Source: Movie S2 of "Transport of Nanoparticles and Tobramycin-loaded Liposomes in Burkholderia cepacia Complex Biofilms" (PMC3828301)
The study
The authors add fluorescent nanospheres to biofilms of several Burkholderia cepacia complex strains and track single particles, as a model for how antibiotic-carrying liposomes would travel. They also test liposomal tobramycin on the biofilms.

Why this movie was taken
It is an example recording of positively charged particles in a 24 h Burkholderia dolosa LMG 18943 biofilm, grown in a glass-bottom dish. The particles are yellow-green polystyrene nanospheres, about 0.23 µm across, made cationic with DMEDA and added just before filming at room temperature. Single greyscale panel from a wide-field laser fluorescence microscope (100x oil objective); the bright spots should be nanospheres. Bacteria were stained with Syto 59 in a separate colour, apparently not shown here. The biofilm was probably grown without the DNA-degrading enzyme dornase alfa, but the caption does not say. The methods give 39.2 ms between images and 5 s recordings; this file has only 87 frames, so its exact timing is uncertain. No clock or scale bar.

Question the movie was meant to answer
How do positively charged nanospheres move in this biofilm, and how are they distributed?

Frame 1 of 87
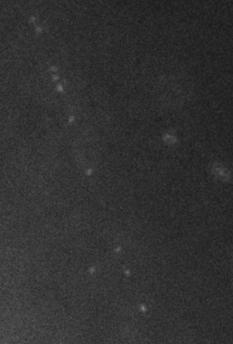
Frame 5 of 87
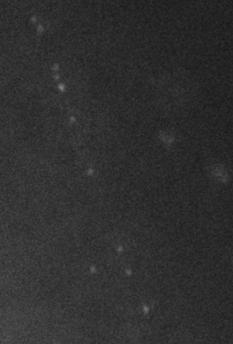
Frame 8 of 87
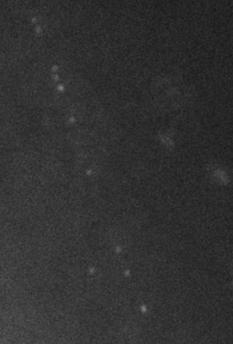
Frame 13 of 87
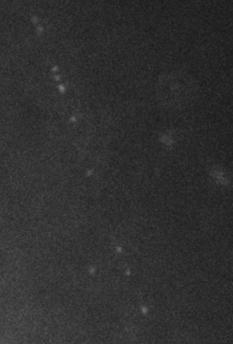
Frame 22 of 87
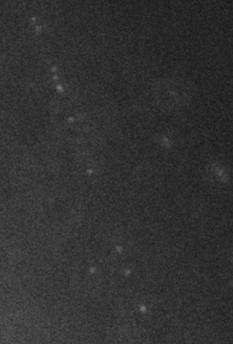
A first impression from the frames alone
Spheres of the file wobble mainly across its line, with neighbours coupled and the top pair tending to oppose the middle. Seen and recorded in the notes: after shared motion is set aside, the spheres move more across the file than along it and close neighbours go together. The uppermost pair often goes against the middle (for example frames 22-27 and 40-51). Established: a flexible strand held at points along its length is softer to bending than to stretching. Inference: the spheres may report thermal bending of an otherwise invisible matrix filament, so ordinary particle tracking would become a measure of single-strand mechanics inside a biofilm. The shifts are fractions of a spot's width, and subtracting an average drift creates some false anticorrelation.

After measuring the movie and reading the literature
Rows of biofilm-bound beads sway sideways
In two biofilm movies, tiny beads that lie in a row shift sideways against one another much more than along the row, as if held on an unseen thread or soft edge; what drives the sway and what resists it could not be settled.

Three tests the claim needs cannot be run on these files: spheres fixed to glass, faster frames, and enzyme treatment during filming. A fourth, string against bending rod, came out undecided. What follows is therefore about motion, not about its cause.

The seven upper spheres move against each other mainly across their line. In 20 of 21 pairs the main axis of relative motion is within 15 degrees of the perpendicular, in both halves of the movie; 2 of 21 lie near the image x-axis. Spacing along the line is nearly constant, 0.26-0.40 px, close to localisation error, while sideways motion reaches 1.08 px. The excess survives removal of rotation and stretch. Neighbours move together and the coupling fades with separation (r = -0.82 to -0.89, p<0.001 with all four references). The closest pair shows no excess and one sphere jitters on its own. The lower four spheres do not show the pattern among themselves (1 of 6 pairs).

The top pair does not reliably oppose the middle. Subtracting the file's mean nearly forces that result even for independent spheres, and with an outside reference the correlation is positive.

Movie S1 repeats the effect: 15 of 15 pairs in a chosen file, 24 of 28 with every in-line sphere, 16 of 21 in the tilted stretch. The off-file spheres there, which I first took as a contrast, turned out to contain a second row at 123 degrees. It wobbles at 33.1 degrees, with 33.0 expected, in 8 of 10 pairs. This was noticed afterwards and rests on five spheres, but two rows with different axes in one recording rule out a single shaking stage. Finer tracking of local direction does not hold: r = 0.39 over 37 unfiltered pairs and -0.32 within the tilted part.

A shared strand or soft edge that yields sideways explains this best. The raw growth of variance with separation looks string-like (exponents 0.74 and 0.67), yet after removing rotation a rod fits slightly better in both movies. Thermal drive is unproven: slow trends and a weak link to shared jitter remain.

The paper reports fibre-bound spheres, probably on eDNA, and cites these movies. Its figures and table show only single-sphere alpha, diffusion and bacterial killing. In this strain dornase did not raise the diffusion coefficient, so eDNA is not secure here. New, as far as I could search, is the directional, neighbour-shared motion of beads on a biofilm strand; the physics is ordinary, and the earlier Ghent study was not opened. In practice, subdiffusion fitted to such spheres partly describes the structure they sit on.

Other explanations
1. Stage or camera vibration, or drift subtraction. Shared jitter is real (0.73 px across, 0.50 along) but cancels in pair differences; two rows in one movie have different axes. The near-vertical S1 file alone cannot exclude it: 15 of 15 pairs are also within 15 deg of image x. 0.03.
2. Fit noise, overlap or spot shape. Injected static spots are near isotropic (S2; S1 0.04-0.07 px). 0.02.
3. Row-by-row readout. EMCCD, 3 ms image acquisition; pairs at nearly the same height also move (8-9: 0.76 px across). 0.02.
4. Rigid rocking. Contributes, but not alone: 0.29-0.46 px remains across after removing rotation; AIC -223 against -289.5. 0.05.
5. Soft edge of a sheet or cell cluster seen side-on. Background is brighter left of the file. Not excluded. 0.18.
6. Driven sway (residual flow, swimming cells, shaking of a soft strand). The first file mode correlates r = 0.27 with shared jitter, just above the p~0.05 level; slow trends exist (lag-10 autocorrelation 0.23 in the first mode). Not excluded as part or main cause. 0.4.

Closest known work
Nearest opened: PMC3828301, the source. Same movies and fibre-bound cationic spheres. What is left as new: relative motion is mainly across the row and shared by neighbours.
PMC7864955 (opened at keyword passages): diffusion of charged nanospheres in biofilms; the passages returned deal with diffusion, none with anisotropy or pair motion.
PMC5460257 (opened for keywords only): particle-tracking microrheology of P. fluorescens biofilm; no match for anisotropy, correlation, drift, fiber or filament.
PMC10710452 (opened at keyword passages): B. cenocepacia streamers need eDNA; shows such filaments exist in this group, no bead fluctuations found.
PMC8875184, PMC4180755 (abstract openings only): DNA mechanics from bead fluctuations in engineered assays; same principle, not biofilm.
Reference 26 of the source, which first reported spheres on fibres: not found in the searches, not opened; it may describe the motion.

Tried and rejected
Rejected: opposition of the top pair; drift, lab-axis vibration, readout skew, fit noise and rigid rotation as sole causes.
Withdrawn from my first version: tension favoured over bending; agreement of string slopes and a 4-15 pN tension; r = 0.90 for axis tracking (selected pairs); off-file spheres of S1 as a negative control. 11 of 15 of their pairs also lie perpendicular to the line joining them, because five of the six form a second row.
Unusable: horizontal arm of S1, overlapping blurred spots; first rod fit (numerically invalid, redone); first noise simulation (redone).
Cannot be run on these files: glass-fixed beads, faster frames, temperature, DNase during filming, length calibration.
Searches on strand fluctuation and bead tracking found no biofilm example.

